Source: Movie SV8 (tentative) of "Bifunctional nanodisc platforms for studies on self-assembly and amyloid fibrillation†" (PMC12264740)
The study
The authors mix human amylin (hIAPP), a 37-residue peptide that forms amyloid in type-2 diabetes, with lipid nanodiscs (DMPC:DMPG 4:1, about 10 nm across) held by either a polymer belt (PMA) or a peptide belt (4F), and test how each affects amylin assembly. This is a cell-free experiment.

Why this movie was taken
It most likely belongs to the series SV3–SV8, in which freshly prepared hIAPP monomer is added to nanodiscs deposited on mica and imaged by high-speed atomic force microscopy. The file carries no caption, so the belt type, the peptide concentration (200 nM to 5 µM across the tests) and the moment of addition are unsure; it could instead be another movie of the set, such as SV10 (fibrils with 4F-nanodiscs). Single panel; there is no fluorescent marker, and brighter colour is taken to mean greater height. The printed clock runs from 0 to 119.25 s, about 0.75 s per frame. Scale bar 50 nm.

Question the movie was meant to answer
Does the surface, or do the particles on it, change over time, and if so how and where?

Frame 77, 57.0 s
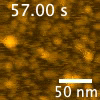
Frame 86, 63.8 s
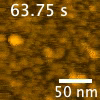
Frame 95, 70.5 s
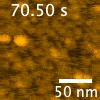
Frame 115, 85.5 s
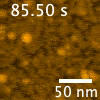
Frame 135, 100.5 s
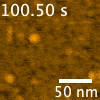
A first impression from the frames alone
Crowded low particles turn into a nearly continuous, smoother film with shrinking pits. Frames: separate spots at 57 s lose their outlines. By the notes' estimate, bare ground falls to about an eighth of the field at 70.5 s and a few per cent at 100.5 s, leaving small pits, and the ground becomes smoother. Inference: a close-packed disc layer should keep roughly 10 nm graininess, so smoothing hints at discs opening into a supported bilayer or at a continuous peptide-lipid film. Established: lipid particles on mica can crowd and then spread into bilayer patches. A blunted tip or a mobile layer averaged during scanning could also erase the graininess.

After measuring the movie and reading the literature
Added amylin fills gaps between nanodiscs smoothly
Within about a minute of adding amylin to lipid nanodiscs on mica, a low layer fills the bare gaps and its pits close until it is nearly as smooth as the starting surface, most simply because amylin coats the mica, as the authors already report, rather than because the discs open into a membrane.

What cannot be tested comes first: the movie has no label, no height scale, and the set has no amylin on bare mica. What the layer is made of is inference.

What is seen. Before peptide, separate particles sit on flat mica. After the blackout at 27.75-35.25 s, low spots crowd the gaps and merge. Bare ground falls from 0.59 of the field at 36 s to 0.07 at 70.5 s and about 0.03 at 102 s; pits shrink from 0.20 to 0.03 between 61.5 and 102 s. The main level rises about 40 units while the lowest points stay put. Roughness doubles, then falls to its starting value by 117 s. The observation holds.

Artefacts. The bright particle narrows and the layer's texture repeats better from frame to frame late than early, which argues against a blunted tip or blur. Contrast of everything shrinks after about 100 s, so some late smoothing may be scale or force.

What it probably is. The 102.75 s frame is the Fig. S3 panel for 4F discs + 5 µM hIAPP, and the caption's addition at 28 s fits. Gaps fill in 4 of 4 movies at 1-5 µM, one of them only partly, in 0 of 2 at 0.2 µM and in 0 of 1 without peptide. With 4F discs half-rise comes 29 s after 5 µM and about 330 s after 1 µM. The rise is 0.48-0.75 of displayed particle height in 3 of 3 measurable movies. Particles covered only 18-25% of the field beforehand, too little for a full bilayer. Of 9 old particles tracked into the filling phase 7 kept their height. This fits peptide coating mica between discs, which a positive peptide on negative mica should do (established chemistry). Discs opening into a bilayer is disfavoured.

What goes against it. The tallest particles lose height, a wash is described only in the general Methods, and PMA + 1 µM shows no level rise. Some lipid in the layer is therefore not excluded. Fig. 2c/2d suggests the belt changes the rate. The reader's argument from lost 10 nm grain fails: no such peak exists even when spots are crowded, and grain length barely changes.

Paper. The authors say hIAPP filled the space and print this frame. Surface build-up of amyloid peptides is known elsewhere. Only the time course is extra. Low interest.

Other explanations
1. Mixed peptide-lipid layer, lipid drawn from discs or from solution: about 13%. For: the tallest bodies shrink; a wash is not confirmed for this movie. Against: 7 of 9 old particles hold height during filling; the paper reports little disc height change. Cannot be excluded without labelled lipid.
2. Discs opening into a supported bilayer: about 3%. Against: 18-25% coverage, step below disc height, dependence on peptide dose, build-up from scattered new spots, no grain coarsening.
3. Newly landed discs packing closely: about 4%. Against: dose order, layer lower than the discs. A wash is assumed.
4. Tip blunting, blur of a mobile layer or display/force change as the main cause: about 5%. Against: repeats in separate movies, level rises over a fixed floor, texture becomes more fixed. For: all contrast shrinks after about 100 s, so it probably contributes to the last smoothing.

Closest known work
PMC12264740 (opened; source) is the nearest: same movie, same gap filling attributed to hIAPP, a printed frame of the film. Left as new: only the time course of coverage, pits and roughness.
PMC5372363 (opened): amyloid peptides at nanomolar dose gather densely on a surface while the bulk stays clear, with time-lapse AFM; differs in Abeta42/alpha-synuclein, amino-functionalised mica for Abeta, hours not seconds, globules not a smooth layer, no discs.
PMC7352471 (passages read): HS-AFM review of Abeta and amylin by overlapping authors; no matching film in passages read.
PMC13740689 (passages read): early hIAPP aggregates with lipid vesicles by AFM; no film in passages read.
PMC5381093 (not opened; abstract opening): polymer nanodiscs swap lipids by collision; bears only on the lipid-mixing rival.

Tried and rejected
10 nm packing peak in the roughness spectrum: absent even when spots are crowded, so its absence cannot show discs opened. Spot counting in the crowded phase: 16-28 peaks, no trend. 'Belt does not matter': dropped after Fig. 2c/2d. s009 level and sd: saturated scale; replaced by dark-gap share. Height in nm: no colour bar. Literature searches found no direct match for hIAPP film on mica or discs collapsing on mica.

